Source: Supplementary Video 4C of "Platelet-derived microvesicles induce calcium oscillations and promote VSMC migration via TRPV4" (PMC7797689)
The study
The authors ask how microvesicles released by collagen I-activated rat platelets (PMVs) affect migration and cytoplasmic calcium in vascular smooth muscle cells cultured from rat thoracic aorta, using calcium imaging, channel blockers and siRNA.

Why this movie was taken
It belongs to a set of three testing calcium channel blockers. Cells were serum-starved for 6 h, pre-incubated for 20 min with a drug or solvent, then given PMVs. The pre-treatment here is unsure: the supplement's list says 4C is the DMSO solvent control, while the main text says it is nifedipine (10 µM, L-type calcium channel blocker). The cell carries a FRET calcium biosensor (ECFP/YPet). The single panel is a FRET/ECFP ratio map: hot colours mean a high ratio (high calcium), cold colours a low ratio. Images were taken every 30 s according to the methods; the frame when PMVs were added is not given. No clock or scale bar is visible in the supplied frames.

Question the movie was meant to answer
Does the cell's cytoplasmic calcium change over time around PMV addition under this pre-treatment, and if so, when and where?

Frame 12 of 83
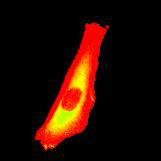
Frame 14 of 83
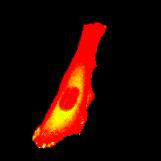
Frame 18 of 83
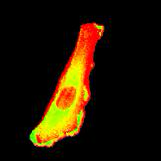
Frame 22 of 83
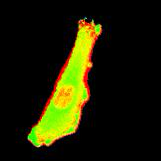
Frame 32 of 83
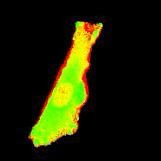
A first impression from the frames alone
The nucleus moves toward the far, narrow end while the cell body stays in place. From frame 12 to 83 the nucleus moves steadily toward the narrow end. By eye the shift is roughly a quarter to two fifths of a nuclear length, visible at both poles. The flank knob and the lobe beside the nucleus hardly move between frames 15 and 83, and the two cell ends move much less than the nucleus, so stage drift cannot explain all of it. The notes report no migration and missed this. Nuclei can be moved by actomyosin flow or by microtubule motors, and nuclear repositioning can accompany a change of polarity. Inference: the cell may be repolarising before it migrates, which matters because the study is about migration. The baseline of frames 1-10 is too short to show that the movement began with PMV addition.

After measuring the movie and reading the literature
Nucleus creeps toward one end of a muscle cell
In one nifedipine-treated rat artery muscle cell given platelet vesicles, the nucleus crept about a fifth of its own length toward the narrow end while the outline of the cell stayed almost in place; the cause was not tested.

What could not be tested comes first: there are too few control cells, no long baseline, no front or centrosome marker and no motor inhibition, so nothing here shows why the nucleus moves.

In this one cell the movement is real but smaller than stated. An ellipse fitted to the nucleus (overlay) moves about 9 px up and 10 px left between frames 12-17 and 75-83. Most of the leftward part is shared by the whole cell. With the outline registered, 5.7 px remain along the cell axis. Relative to the right flank with its knob and lobe, 6.6 px remain, at about 0.11 px per frame throughout. A weaker flank fit gives only 3.4 px, and a cruder tracker lost the nucleus. The knob and lobe stay put along the image. The nucleus is about 28 px long, so the shift is roughly a fifth of its length, or about 4 um by a rough reading of the Fig 4A scale bar.

Frame 11 is a misplaced late frame, matching frame 83 far better than its neighbours. The ten baseline frames could hide a pixel of drift, so onset at vesicle addition cannot be shown. Among trackable vesicle-treated cells, 2 of 3 drift: this one and the Fig 2C cell, about 7 px. The vesicle plus DMSO cell has no net shift. The single medium-only cell looks still, but tracking failed after frame 54.

The Fig 2C movie has a further fault: its first eleven frames are pixel-identical copies of its last nine, so its apparent return to the start proves nothing. Labels are unreliable too: Fig 4A places the present cell in the nifedipine row, and Fig 2C reverses the listing of S2A and S2B.

The passages and figures I read do not mention nuclear movement; they report calcium, wound closure and migration distance. Figs 3, 5 and 6 were not viewed. Nuclear motion in elongated cells is known from glioma (PMC3972233), and stimulated repositioning from starved fibroblasts (PMC8043254).

My best reading is ordinary slow nuclear repositioning, perhaps with relaxation after the shape change at frame 12. Repolarisation before migration remains possible but untested. A decisive test would track nuclei against outlines in raw ECFP images, with a baseline of 30 minutes or more, in many medium-only, vesicle, and vesicle plus nifedipine cells.

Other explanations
1) Early repolarisation or nuclear positioning triggered by PMVs, about 0.12. For: LPA moves nuclei off the centroid in starved fibroblasts (PMC8043254); a second PMV cell drifts; the DMEM cell looks still. Against: the PMV + DMSO cell shows no net shift. No marker of front or centrosome, no migration seen, and a 10-frame baseline in which 0.1 px/frame would give only 1 px, equal to its scatter (±0.96).
2) Slow relaxation after a contraction or shape change at frame 12, about 0.10. For: the cell outline jumps at frame 12 and drifts afterwards; in S2B nuclei and outline drift after frame 12. By flank-contour fit the nucleus in frames 1-10 (-64.9±1.6) is already near its final position (-66.0), which would make the movement a return; I distrust this because the knob is absent in those frames. Against: by whole outline the nucleus ends 6.7 px beyond its baseline position (-69.9 to -63.2), and the shift is still growing linearly late in the movie. S2B cannot test a return because its 'baseline' is a copy of the end.
3) Artefact of drift, threshold, channel misregistration or frame order, about 0.03. For: frame 11 is out of order, both flanks carry red rims, the field drifts, and registrations differ (3.4 to 6.6 px). Against: outlines change smoothly from frame 13 on (neighbour overlap mostly above 0.94) and fitted ellipses sit on the nucleus.

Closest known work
Nearest opened: PMC3972233 (passages read): nuclei move within bipolar C6 rat glioma cells, with dynein and microtubules as main drivers. Same: nucleus moves along the axis of an elongated cell. Differs: glioma, micropatterns, oscillation, faster.
PMC8043254 (passages read): starved, wounded NIH 3T3 fibroblasts given LPA move nuclei away from the centroid through actin flow and dorsal actin cables. Same: stimulus after starvation, nucleus shifts relative to the cell. Differs: fibroblasts, wound edge, LPA, defined front.
Not opened, abstract openings only: PMC5140269 (calcium rise transiently resets actin) and PMC5385055 (review of smooth muscle migration).
What is left as new: only the cell type and setting (one VSMC under nifedipine after platelet vesicles). None of 5 searches showed this; that is a limited search.

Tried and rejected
Frame 11 as a nuclear jump at PMV addition: rejected, it is a misplaced late frame.
Pure stage drift: rejected by outline and landmark registration.
S2B as a return to baseline: rejected, its baseline frames are exact copies of end frames.
Disc tracker: disagreed with the ellipse fit in the main movie and failed in S2A and S5A (negative or weak contrast, implausible nuclear separation). In S4A it gave about +1.7 px net axial shift against -0.3 by ellipse. Used only for S2B, where contrast and separation (22.0-23.6 px) were stable.
A first version of that tracker crashed on S2A.
S2A ellipse values after frame 54: discarded as lost tracking.
Flank-contour position of frames 1-10: distrusted, knob not yet present, though it speaks against a net move past baseline.

